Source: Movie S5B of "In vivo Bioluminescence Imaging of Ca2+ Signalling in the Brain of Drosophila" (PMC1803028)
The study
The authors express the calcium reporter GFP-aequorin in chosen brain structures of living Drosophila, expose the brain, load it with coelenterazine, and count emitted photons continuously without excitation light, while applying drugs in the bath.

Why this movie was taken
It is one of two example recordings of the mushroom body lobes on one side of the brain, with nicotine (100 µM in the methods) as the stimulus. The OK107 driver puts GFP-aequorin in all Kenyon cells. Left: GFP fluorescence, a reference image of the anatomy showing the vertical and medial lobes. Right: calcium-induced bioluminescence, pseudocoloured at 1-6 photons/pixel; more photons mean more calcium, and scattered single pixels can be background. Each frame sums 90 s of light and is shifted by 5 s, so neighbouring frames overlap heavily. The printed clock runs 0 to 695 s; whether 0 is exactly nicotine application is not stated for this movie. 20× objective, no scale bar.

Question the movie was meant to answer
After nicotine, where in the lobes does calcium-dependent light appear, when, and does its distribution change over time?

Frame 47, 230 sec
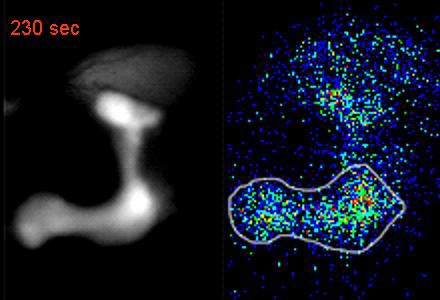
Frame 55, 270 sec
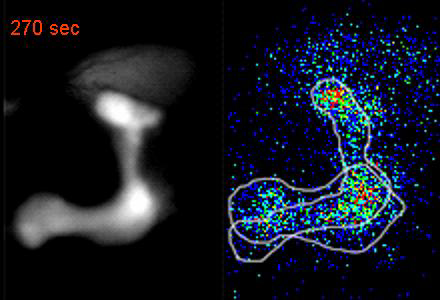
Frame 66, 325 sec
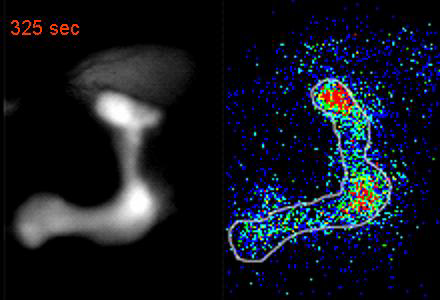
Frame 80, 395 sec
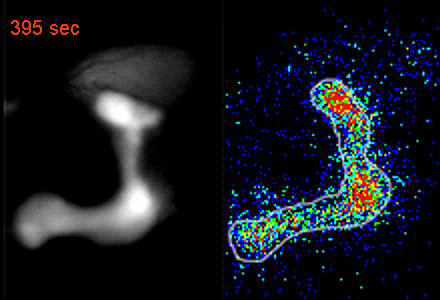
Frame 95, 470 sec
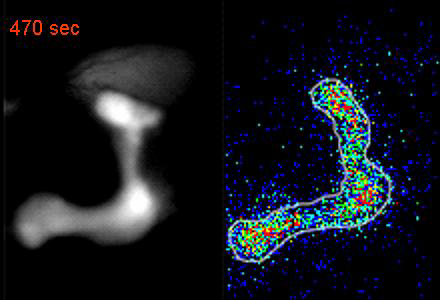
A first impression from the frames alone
Branches of one apparently single Kenyon cell class respond minutes apart. Seen: in the third step the nearer vertical tip starts near 200 s and stops gaining near 330 s. The junction strengthens from about 250 s and peaks near 385 s. The medial branch is still weak at 325 s and becomes dense only at about 445-475 s, when the vertical tip is already fading. Known: an α/β axon bifurcates, and a spike would reach both branches within milliseconds. Inference: calcium is controlled locally in each branch (store release, entry, neuromodulatory input), or different axons of one class are recruited in turn. The contour treats this as one pattern, and the background does not explain the lag. One fly and 90 s sums limit the timing, but smoothing equal for all sites cannot create a lag of this size.

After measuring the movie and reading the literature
Vertical branch lights before medial in one fly
In one of the two example flies, the vertical branch of a fly memory centre lit up about 100 seconds before the medial branch after nicotine; the paper already states this order, but its other example fly does not show it.

Nicotine first excites the mushroom body calyx and cell bodies; minutes later a slow calcium signal appears in the axon lobes. The finding says that, in its last step, the vertical branch lights long before the medial branch, although alpha/beta axons enter both.

What limits it comes first. Of two flies in which alpha and beta can be told apart, one shows the lag. In the companion fly (S5A) beta rises 10-30 s before alpha. No alpha/beta-only or single-cell recording exists, so the cause cannot be tested here.

In this fly the observation is right. The vertical tip reaches half its rise at 265 s and peaks at 365 s; the junction at 320 and 380 s; the shaft at 350 and 425 s; the medial tip at 370 and 465 s. The tip-to-tip lag is about 105 s at half-rise (90-120) and 100 s at peak (65-150). It survives three photon thresholds, non-overlapping sums, shifted regions and removal of fading gamma light. The intervals describe noise within one fly. S4 has vertical before medial by about 40 s in both hemispheres of one fly, but there the lobes mix cell classes.

The paper has already said it: the last component occurred in the vertical (alpha) lobe "and then in the medial (beta) lobe". Fig. 3E fly 2 shows a bright vertical tip with a weak medial branch at 350-470 s, then both lit. It gives no lag value and does not mention that fly 1 differs.

As to cause, the spike argument loses force: TTX does not change the delayed response, while thapsigargin reduces it. Slow store release, timed locally along the axons, is the best account, at about 0.5. KCl, which depolarises the cells directly, gives a vertical lead of only 0-20 s in S7 and seconds in Fig. 1D. Those small leads also go the same way, so a minor part of the lag could be drug access. Mixed cell classes remain the main rival, since OK107 labels them all and beta' cannot be subtracted. Local control of Kenyon axons is known from other work (PMC7541083).

What is left as new is small: the size of the lag, its absence in the second fly, and a vertical tip that rises before its own shaft in one fly but not in the other. Several flies with an alpha/beta-only driver, read from the raw photon list, would settle whether the order is real biology or variation between flies. I score it as a real pattern in one fly, already in the source paper.

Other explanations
1. Mixed Kenyon classes or subclasses under one contour. For: OK107 labels all; the paper says beta, beta' and gamma are hard to separate. Against: vertical tip sits at the medial-side alpha position, and gamma subtraction leaves the lag; gamma subtraction does not remove beta'. About 0.25.
2. Different alpha/beta axons recruited in turn. Against: each axon enters both lobes, so this alone should light both together; it needs unequal response or reporter too. For: not excluded by a population signal. About 0.12.
3. Local modulatory or inhibitory input. For: APL inhibits Kenyon axons locally (PMC7541083). Against: TTX has no effect, though non-spiking release remains possible. About 0.06.
4. Uneven drug access, drift or focus. For: vertical lobes also lead slightly with KCl (0-20 s in S7, seconds in Fig. 1D). Against: far smaller than 100 s; little movement. About 0.04.
5. Reporter use-up, non-linearity or display clipping. Against: three thresholds keep the order; use-up could shorten the vertical signal but not delay the medial rise. About 0.03.

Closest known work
PMC1803028 (source, opened): nearest; same movie and same alpha-then-beta order in words. Left as new: only the lag value, its absence in fly 1, and the tip-before-shaft order in fly 2.
PMC4596083 (opened by passages): same group, nicotine 25 uM; lobe subtypes not separated and only calyx/cell bodies and medial lobes quantified.
PMC7541083 (opened by passages): local inhibition of Kenyon axons by APL; same principle of local axon calcium, different stimulus.
PMC1779901 (could not be opened; title seen in a reference list): branch-specific alpha/beta memory trace after training.
PMC12626334, PMC8982635 (not opened; abstracts in search): compartment differences in release-site scaffold and PKA activity.

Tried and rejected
Rejected as cause of the lag: clipping, window overlap, region placement and fading gamma light, drift and background. Tested and not upheld: a general alpha-before-beta rule (S5A) and a general tip-before-shaft order (S5A). The mid-medial region was dropped because its bootstrap locked onto earlier gamma/beta' light. S1 was dropped as an alpha/beta control because its vertical lobe cannot be picked out clearly; S7 KCl and Fig. 1D replace it.

